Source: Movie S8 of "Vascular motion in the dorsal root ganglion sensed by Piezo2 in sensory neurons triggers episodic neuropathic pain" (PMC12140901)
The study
The authors use a mouse model of neuropathic pain, spared nerve injury (SNI: two of the three branches of the sciatic nerve are tied and cut). They image the DRG in living, anaesthetised mice and examine how its blood vessels and sensory neurons behave after the injury.

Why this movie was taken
It belongs to the mechanical stimulation experiments in SNI mice, recorded 3-5 weeks after injury, in the L4 DRG. Sensory neurons express the calcium sensor GCaMP6s (green, brighter when calcium rises); sympathetic neurons do not. Blood vessels generally look dark. A blunt glass pipette (about 25 µm across) on a micromanipulator is pressed gently on a visible vessel; the methods give about 170 µm displacement over 5 s. Imaging was widefield through a 4x objective, typically 1.25-1.67 frames per second. Single panel; the two frames seen carry no clock, scale bar or labels, and playback speed is not stated.

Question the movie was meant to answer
Does pressing on a blood vessel change calcium in the ganglion's sensory neurons, and if so, where and when?

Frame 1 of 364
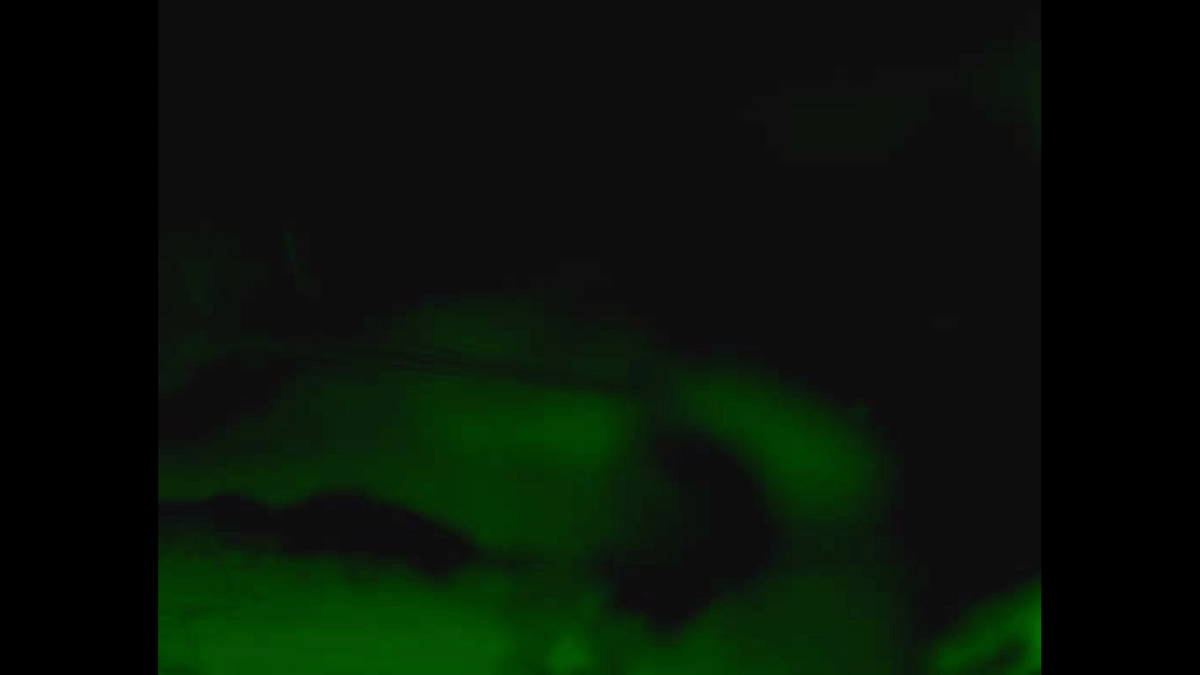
The L4 DRG houses the cell bodies of sensory neurons serving much of the hindlimb, wrapped in satellite glia. Its cell-body-rich area has about seven times the capillary density of its fibre-rich area [PMC2289805]. Their spikes normally start in the periphery and pass the ganglion on the way to the spinal cord, so most cell bodies are quiet at rest. When one fires, calcium enters through voltage-gated channels and GCaMP6s brightens; after single spikes in mouse DRG neurons the signal decays with a time constant near 0.7 s [PMC5898788], and longer after trains. After SNI, many of these neurons have cut axons, and in other nerve injury models some become hyperexcitable and fire from within the ganglion. Pressing on a vessel asks whether deforming its wall can excite the neurons around it, perhaps through mechanosensitive channels or signals released by vascular cells.

At this moment the ganglion appears to be at baseline: the tissue gives a low, diffuse glow, probably resting GCaMP6s plus autofluorescence blurred by widefield optics, and no cell body stands out as active. The irregular dark band and the broad curved gap beside the central tissue could be blood vessels, where haemoglobin absorbs light, but gaps or shadows in the surgical exposure are at least as likely. The fine, straight, parallel dark lines crossing the tissue look more like the glass pipette than a small vessel; one frame cannot show whether it touches the ganglion.

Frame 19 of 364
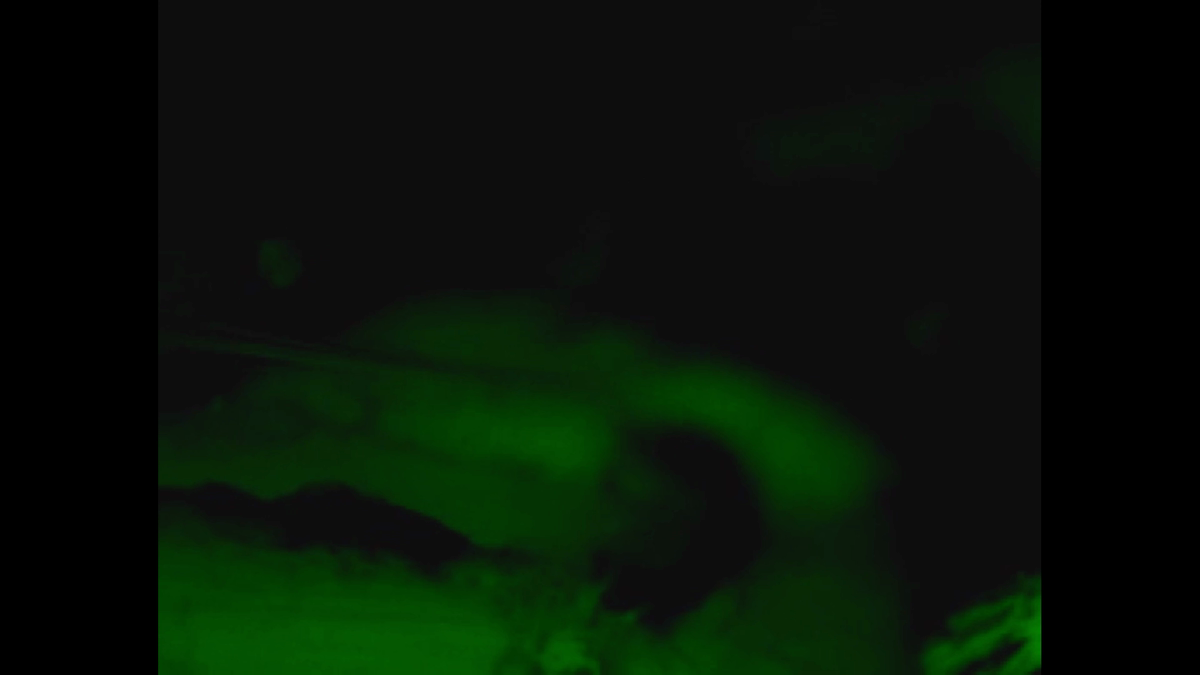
The sensory neurons still appear to be at rest, but the tissue around them has begun to deform. Late in the interval, the brighter central tissue shifts toward the irregular dark band and the tissue arching over the curved gap also shifts, while the band itself hardly moves. Breathing would more likely carry the whole ganglion together, so this uneven strain fits a local push. The fine lines shift at the same time, which makes the pipette a somewhat better explanation for them than a small vessel, though contact with a vessel wall cannot be seen.

No discrete cell body lights up and no brightening spreads from the moving region. The faint spot beyond the ganglion sharpens along with detail elsewhere, so it is poor evidence of calcium entry. If pressing has begun, the strain is probably still too small to excite nearby neurons, or their response comes later; weak signals could also be lost in the widefield haze.

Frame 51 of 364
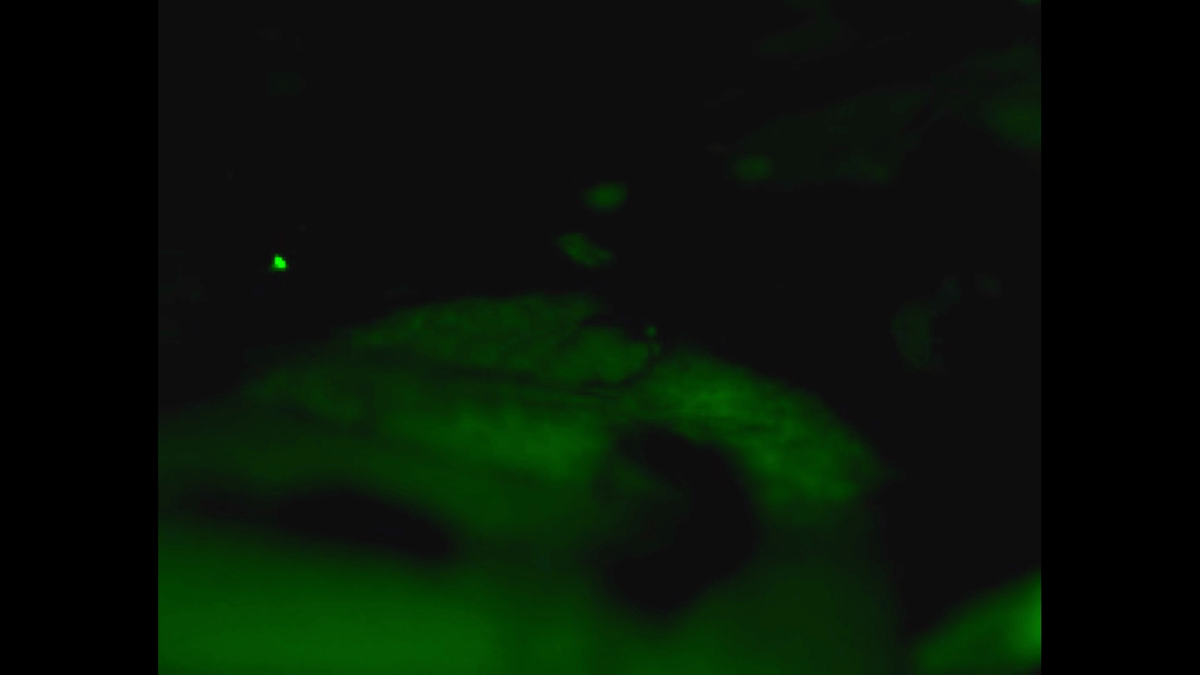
The sensory neurons still show no response, although the tissue displaced at frame 19 stays displaced. The end of the central tissue near the curved gap remains roughly one to two cell widths from where it lay before the shift, and the deeper dark band was equally sharp as that shift happened, so refocusing does not explain it. The fine straight lines still cross the ganglion in the frames that follow. A pipette resting against the tissue fits best, but nothing shows that it is on a vessel.

The plane of focus then moves through the tissue. The tissue around the irregular dark band blurs while the arching tissue and the strip above the central region sharpen into a fine mottle, probably densely packed neuronal cell bodies with resting GCaMP6s, separated by dim glia and capillaries. On the way, a dark line with a small loop resolves along the lower margin of the central tissue; it is probably a surface blood vessel, though a cleft is possible.

The spot beyond the ganglion shrinks to an intense point as focus changes, then holds steady, whereas a calcium transient from a brief burst would decay; it is more likely a fluorescent particle than a firing neuron. Once focus settles, position and brightness barely change. If the pipette is touching here, this deformation does not drive detectable calcium entry, though weak signals could be lost in the haze.

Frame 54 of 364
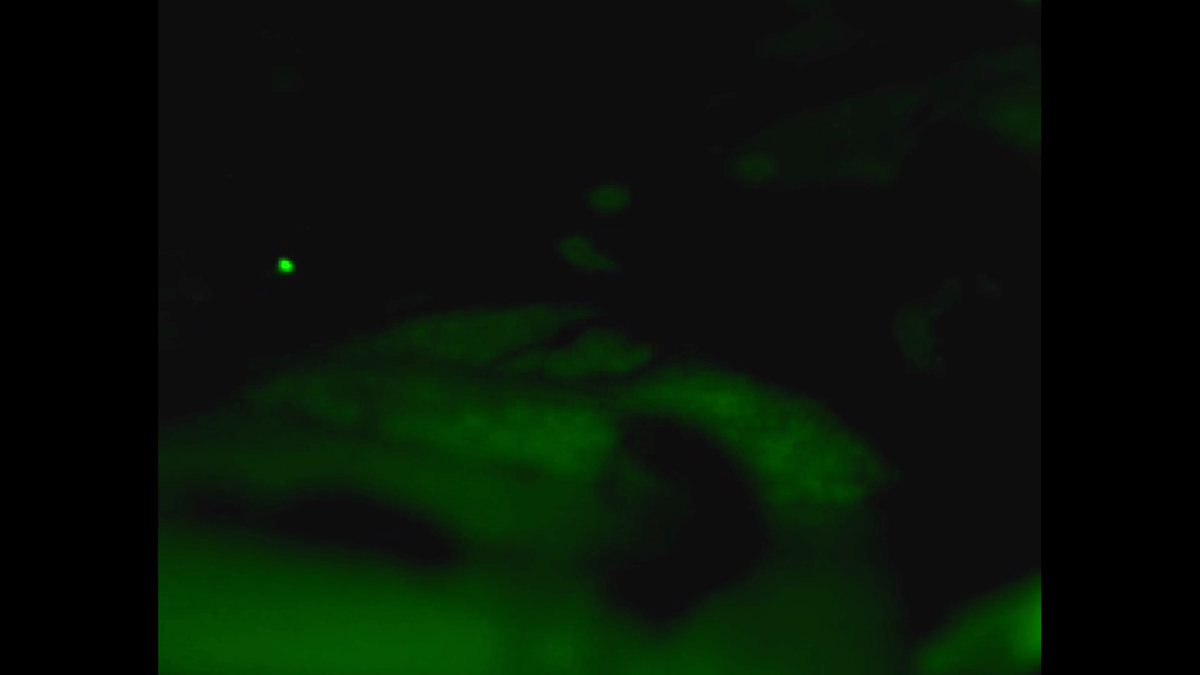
The ganglion moves abruptly, but its sensory neurons still give no convincing calcium response. The outer strip and the crown of the arching tissue sink toward the deeper tissue, a dark cleft in the strip opens, and the end of the central tissue moves part of the way back toward where it lay before the shift at frame 19. The irregular dark band hardly moves and the particle beyond the ganglion shifts only slightly and stays sharp, so neither whole-field movement nor refocusing alone explains this. Release or repositioning of a pipette that had been holding the tissue would fit; a body movement is possible, and contact itself is not visible.

The strip dims while mottle sharpens in the central tissue and the far limb of the arch, as expected when these layers move to different depths. Firing neurons should instead appear as discrete cell bodies brightening above their neighbours. The cleft could be a vessel or a fold.

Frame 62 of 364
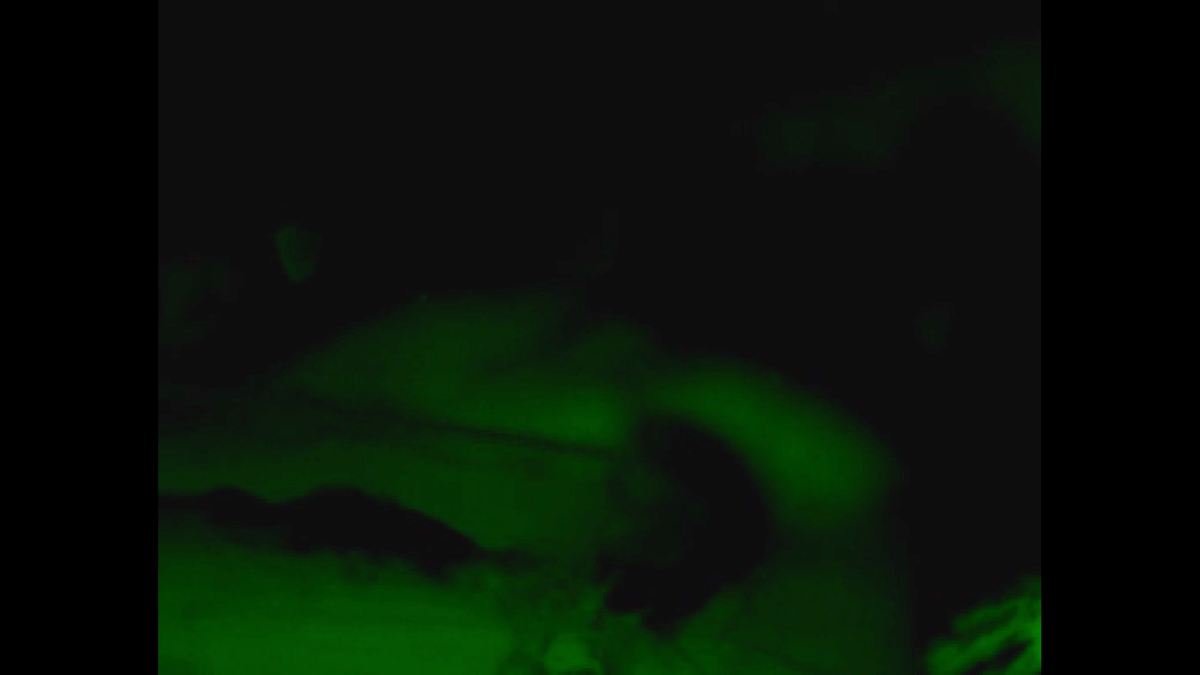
The sensory neurons show no calcium response here; the plane of focus sweeps through the exposed ganglion and out of its cell layer. Midway, the central tissue resolves into rounded, closely packed bright patches, which strengthens the idea that the mottle is neuronal cell bodies at resting GCaMP6s. They sharpen together and then fade together, as the particle beyond the ganglion swells into a dim blur. Neurons excited by a press would more likely brighten individually or spread outward from the contact. The dark line and loop along the lower margin sharpen with them, as a vessel lying on the ganglion would.

The tissue also finishes its recoil: by frame 60 the end of the central tissue is back about where it lay before the shift at frame 19, and the cleft in the outer strip stays open. As the neurons blur, the irregular dark band gains a ragged edge and striated bundles sharpen at the far corner, perhaps muscle or connective tissue. The band and curved gap therefore look more like gaps or shadows in the surgical exposure than vessels.

By the end a thin, straight dark line lies across the central tissue, lower than the lines seen earlier. A vessel would not change place on the ganglion, so this is probably the pipette moved to a new position, but contact is not visible.

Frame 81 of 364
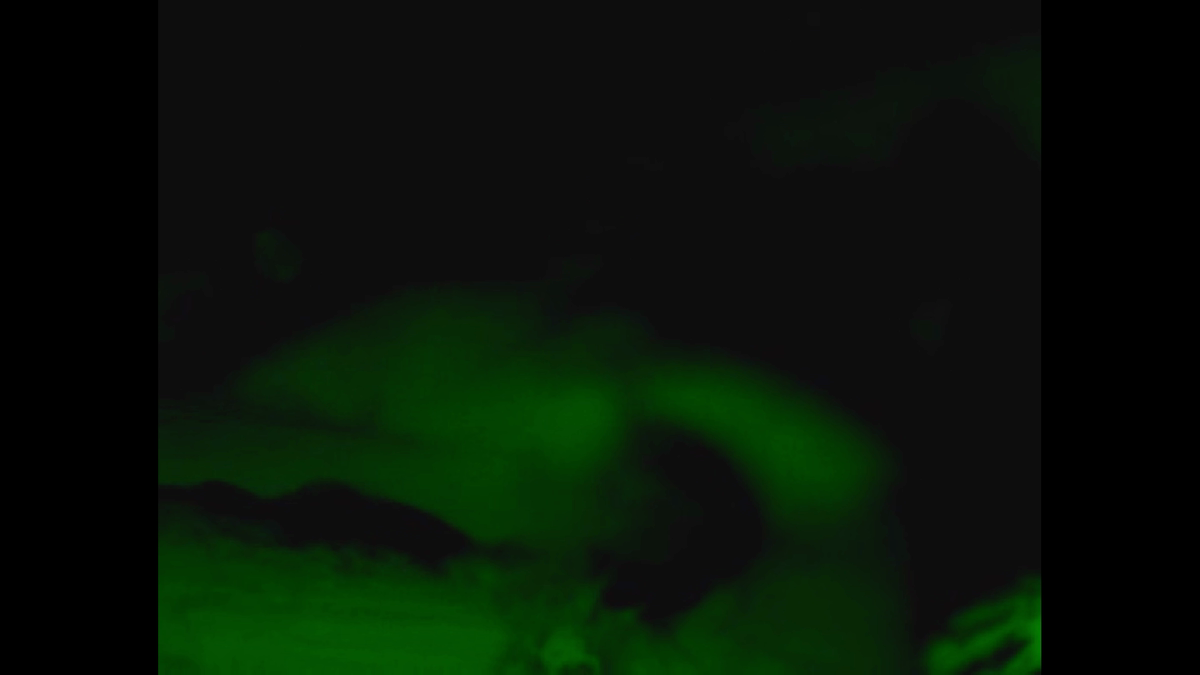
The sensory neurons still show no discrete calcium response. What changes is the thin dark line across the central tissue: it is sharp early on, then its end nearest the curved gap fades and the rest blurs, until only a faint trace remains on the far side. Through most of this, the ragged edge of the dark band and the striated bundles stay nearly as sharp, so refocusing alone is an unlikely cause. A vessel fixed in the ganglion should not fade independently, which favours the pipette or its shadow being lifted or drawn back as it is positioned. A shift of the tissue itself remains possible, and no indentation shows contact.

The central tissue looks slightly brighter and more even where the line had been. Lost shading and blur from out-of-focus cell bodies probably explain this. Neuronal firing is less likely, because no patch rises and decays or spreads from a contact point. With the cell layer this blurred, small single-cell responses could be missed.

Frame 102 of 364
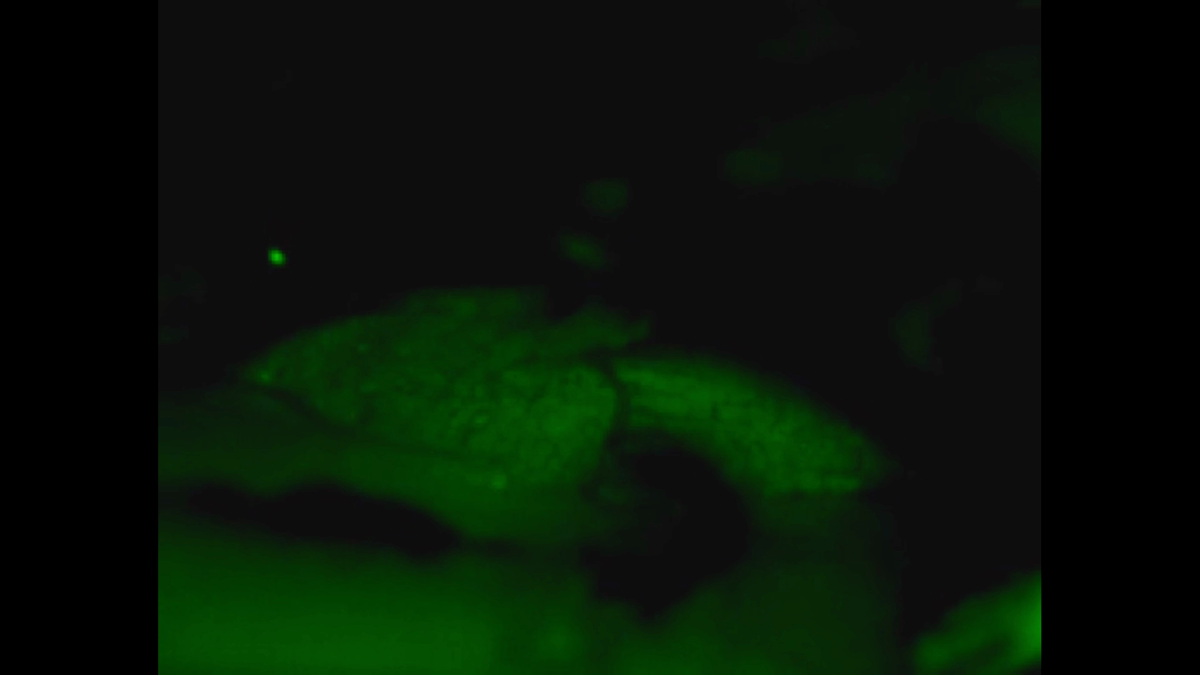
The sensory neurons remain at baseline, and the ganglion's cell layer is back in focus. Rounded GCaMP6s-bearing patches, probably neuronal cell bodies, emerge across the central tissue and the far part of the arch. They sharpen together between frames 91 and 95, as the particle beyond the ganglion shrinks to a point and the striated bundles blur. Such synchrony fits refocusing rather than calcium entry. A few brighter patches, including one at the central tissue's lower margin, then hold fairly steady to frame 102. They may be neurons with higher resting calcium or more sensor, and no transient is seen. The ganglion now lies broader than at frame 60, with its cleft closed, so it has probably been rolled or lifted slightly.

A narrow, curved dark line now separates the central tissue from the arch. It is probably a blood vessel crossing the ganglion's surface, though a cleft is possible. Beside it the arch is streaked lengthwise, perhaps by axon bundles between cell clusters.

A straight, faint dark line also runs in along the lower part of the central tissue and ends among the neurons there, just above the brighter patch. It has the same slope as the line seen at frame 62, so it is probably the pipette brought back, blurred because most of it lies above the cells; a marginal vessel could add to it. No dent is evident, so this looks like a pre-press view in which single-cell responses should be easier to detect.

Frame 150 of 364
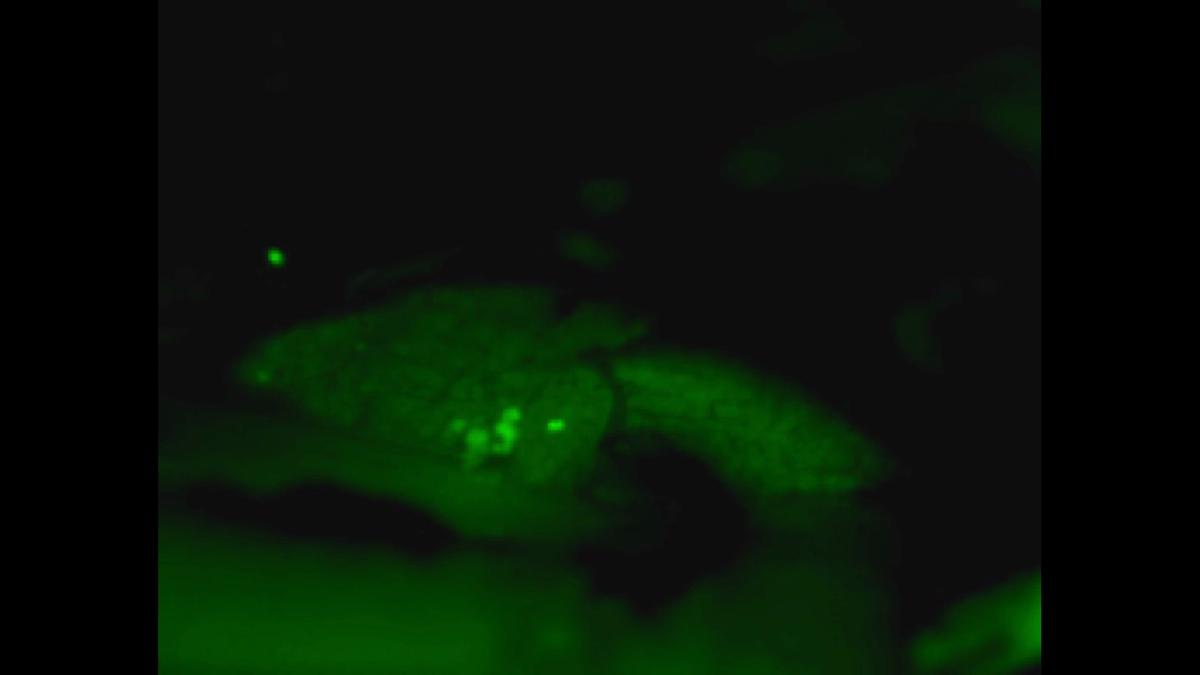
A local group of sensory neurons becomes active, the first convincing calcium response, right beside what is probably the pressed spot. From about frame 116 the end of the straight dark line darkens into a compact patch, most clearly between 120 and 123. At 123 the arch and outer strip shift by a fraction of a cell width while tissue nearest the patch barely moves. The first neuron, touching the patch, lights at 127-128, about 2-3 s after the patch becomes clear at 121 at the typical capture rate if none were skipped. Adjoining cells follow by 135, and by 150 about ten are lit, including a separate one nearer the curved dark line. The particle and mottle stay about as sharp, so refocusing cannot explain this; calcium is entering individual neurons.

The order, dent then firing, fits a press: stretch may open mechanosensitive channels in neurons directly, or a vessel may pass on force or a signal such as ATP. The patch is probably the pipette tip or its dent, though no vessel is resolved beneath it; the dark line along the lower margin is a nearer candidate than the curved one. Later recruitment could reflect deepening pressure or cross-excitation through satellite glia, known after nerve injury. The arch stays quiet.

The bright patch at the lower margin fades by about frame 111 and may have been a small transient or focus effect.

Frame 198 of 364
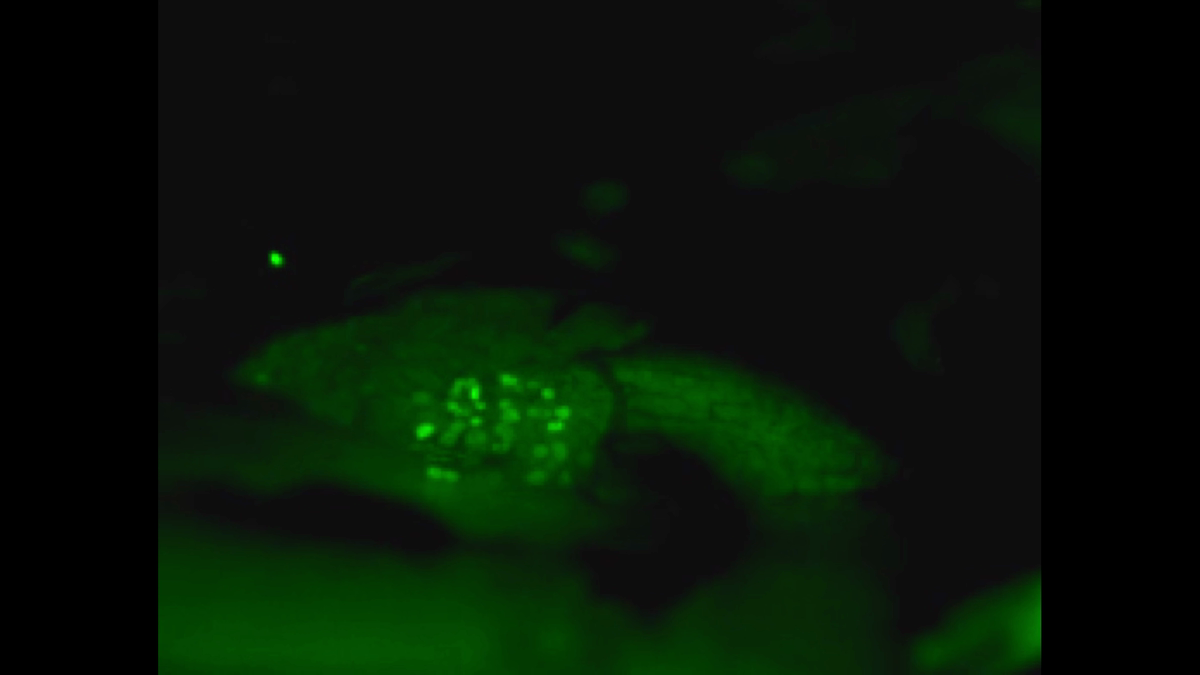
The calcium response spreads from the first cluster through the neighbouring sensory neurons, recruiting about thirty more cell by cell. By frame 158 neurons on either side of the cluster join, followed between 174 and 182 by many near the curved dark line, then by bright neurons on the opposite flank by 190. The first responders dim gradually as the outer ones brighten, so the activity expands outward, although a few distant cells lit early.

At the typical capture rate, allowing for repeated frames and if none were skipped, this takes about 19-26 s, well beyond a 5 s push. The dark patch at the start site persists, and fine dark lines now show beside it, so the pipette may still be in place or the tissue still dented. Stretch alone would probably recruit cells sooner, unless the pressure is still building. A relayed signal is a good candidate: ATP or potassium passing between neurons and satellite glia, or messengers from the vessel, though neither is visible here. In mouse DRG in vivo, activating P2X7 receptors, mostly on satellite glia, excites neurons through pannexin channels and neuronal P2X3 receptors [PMC9330736].

The streaked arch stays without responding cell bodies, so it may be largely nerve fibres rather than cell-rich ganglion.

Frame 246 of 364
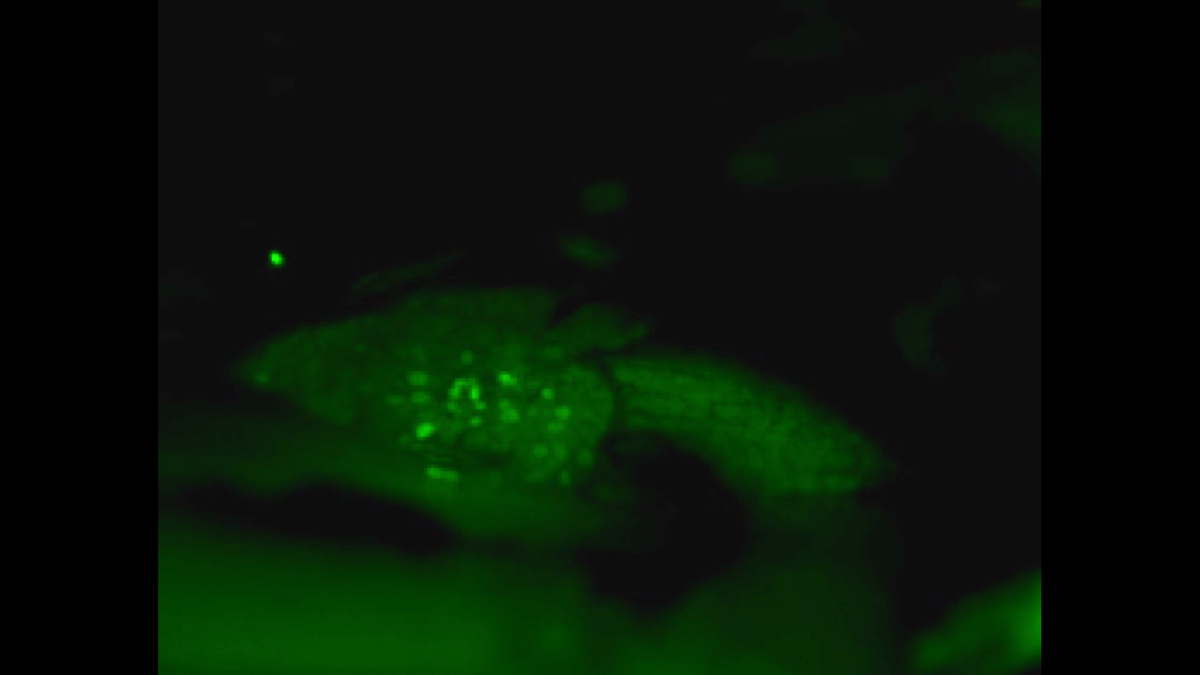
The sensory neuron response moves outward at its margins while its core fades slowly. Between frames 206 and 230 neurons on the flank away from the curved dark line brighten, and others appear above the original group. By 246 a few fainter ones join still farther out on that flank. Meanwhile many central cells and those near the dark line dim, though several stay bright. The particle holds steady, so the opposite trends reflect calcium in individual cells.

The front advances only a few cell widths over about 19-26 s at the typical rate, which fits a diffusing or relayed signal such as ATP or potassium better than a single mechanical wave. The dark patch at the start site is still there, so lasting or creeping pressure remains possible. GCaMP6s normally decays within seconds of a brief burst, so the lasting glow suggests continued firing, sustained calcium entry or slow clearance. Pipette damage could contribute near the start site. The far tip of the ganglion and the arch remain without a spreading response.

